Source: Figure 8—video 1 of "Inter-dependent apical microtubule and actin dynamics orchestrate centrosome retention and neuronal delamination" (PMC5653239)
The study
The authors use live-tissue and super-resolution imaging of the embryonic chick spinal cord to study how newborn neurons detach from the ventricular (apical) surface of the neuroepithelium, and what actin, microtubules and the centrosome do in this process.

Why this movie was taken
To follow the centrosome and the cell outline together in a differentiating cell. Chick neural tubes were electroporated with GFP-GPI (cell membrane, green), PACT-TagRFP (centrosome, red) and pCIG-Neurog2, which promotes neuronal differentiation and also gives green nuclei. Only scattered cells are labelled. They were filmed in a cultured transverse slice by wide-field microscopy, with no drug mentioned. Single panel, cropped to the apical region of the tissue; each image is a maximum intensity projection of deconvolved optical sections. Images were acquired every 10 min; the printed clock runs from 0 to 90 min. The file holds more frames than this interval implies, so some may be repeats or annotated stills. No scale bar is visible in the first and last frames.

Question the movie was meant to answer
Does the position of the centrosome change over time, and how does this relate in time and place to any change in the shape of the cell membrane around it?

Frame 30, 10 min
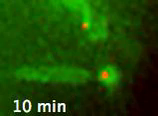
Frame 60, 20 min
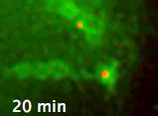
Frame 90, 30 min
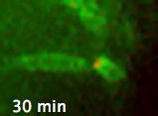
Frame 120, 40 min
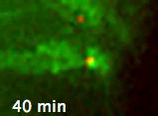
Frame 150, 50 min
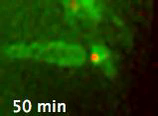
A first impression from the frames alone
The narrowing starts basal to the centrosome but ends up apical to it. Seen: from 10 to 50 min the narrow zone lies between the process and a centrosome still in the endfoot. At 60 min the centrosome sits in the gap. From 70 min it lies in the process tip, with the narrow zone apical to it. Established: neurons in this tissue keep the centrosome when they shed the apical tip. Inference: the first constriction is on the wrong side for retention, so either the neck relaxes and lets the centrosome through, or it is replaced by a new constriction cut into former endfoot. The second option would make the centrosome a landmark for where the neck is rebuilt.

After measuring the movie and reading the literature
Centrosome ends up beyond the cell's early neck
In one newborn nerve cell leaving the inner surface of the chick spinal cord, the tip first narrows on the body side of the centrosome and later on the other side, so the centrosome stays with the cell; the source paper already reports this order, and this movie cannot fully show whether it is one neck or two.

A newborn neuron that leaves the ventricular surface sheds its apical tip but keeps its centrosome. The first reader saw the narrowing begin basal to the centrosome and end apical to it, and asked whether one neck lets the centrosome through or a second is made.

The deciding test, fast volume imaging or marked endfoot membrane, cannot be run here. The movie holds ten distinct images of one cell, and the crossing falls between two of them.

The order of positions holds. In a blind rerun the dimmest point lies basal to the centrosome in 6 of 6 images from 10 to 60 min, as a distinct minimum in 5 of 6. From 70 to 90 min the most prominent minimum is apical in 3 of 3. The simpler rule fails there: the dimmest point is basal in 3 of 3, because the process itself has dim stretches.

I favour one neck, at about 65%. The centrosome's distance from the tip rises from about 19 to 35 pixels by eye and from 18 to 34 blind, while the most prominent neck lies 22-32 pixels from the tip before crossing and 19-24 after. The centrosome also approaches the neck, from 11.5 to 3 pixels, before it crosses. In a microtubule-labelled cell it moves from the apical to the basal side of the cluster.

Two results speak for a second neck. At 70 and 80 min a dip lies about 8 pixels basal to the centrosome, the spacing of the early neck, and a bright membrane cap lies apical to it. The process is 20-23 pixels wide at that dip, against 9-11 at the apical neck, so the first neck would have had to reopen fully in ten minutes. The cap may also be other retained membrane; a related paper reports ciliary membrane at the tip after abscission. I give replacement about 25%. Sections 1.5 um apart also mean that gaps are not breaks.

None of five other movies shows the full sequence; the DMSO cell shows the late half, and ML-7 and taxol cells show no clean crossing in the frames viewed.

The source paper already states that constriction precedes basal centrosome movement, in some cells within the thinned bridge (10 cells, 9 embryos), prints this cell in Fig 8A and draws the sequence in Fig 10. Fig 8-figure supplement 1 adds only sizes. Cause and mechanics are untested here. What remains new is a one-cell measurement that leans towards the paper's reading, so interest is low.

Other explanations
(a) Replacement: the first neck opens and a second is cut in former endfoot apical to the centrosome, about 25%. For: the basal dip at 70-80 min keeps the early neck's spacing to the centrosome; bright cap in the process tip (peak 157 and 141, process median 58 and 56); particle signal falls 38,600 to 25,600 from 60 to 70 min. Against: that dip is 20-23 px wide, i.e. full process width, so the first neck would have had to reopen completely within 10 min; similar dips occur elsewhere in the process (90 min, -17.7); the particle signal was already 30,600 at 50 min and tip brightness 118 at 60 min, before crossing.
(b) The early gap is only tilt or loss between z sections, about 8% as the whole explanation. For: gap signal flickers (near zero at 10, 50, 60 min; bridged at 20, 30, 40 min); 1.5 um sections. Against: the dimmest point lies basal to the centrosome in 6 of 6 images.
(c) Channel or compression artefact, about 2%: the block pattern is confined to the red spot, while the gaps lie beside it.

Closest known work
Nearest: PMC5653239 (opened): the same cell, the same order, read as passage through the constriction. Left as new: only the distances measured here in one cell, which favour but do not prove that reading.
PMC7252506 (opened by keyword passages): chick neurons keep an Arl13b+ ciliary membrane particle at the process tip after abscission, while most ciliary membrane is shed. Relevant to the bright cap; does not address neck order.
PMC7892903 and PMC4823885: seen in listings only. Das and Storey 2014: cited by the source paper, not returned by the search, not opened.

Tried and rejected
Blind neck detection by dimmest point: works before crossing, fails after it, so it cannot on its own prove a single neck. Threshold 10 rejected because it misplaced the tip. Membrane conservation across crossing: particle signal scatters too much (30,600 to 40,900 at 40-60 min). Order in the DMSO cell: endfoot too small in that movie. Neighbouring cell in the main movie: leaves the crop. Drift avoided by measuring within the cell.

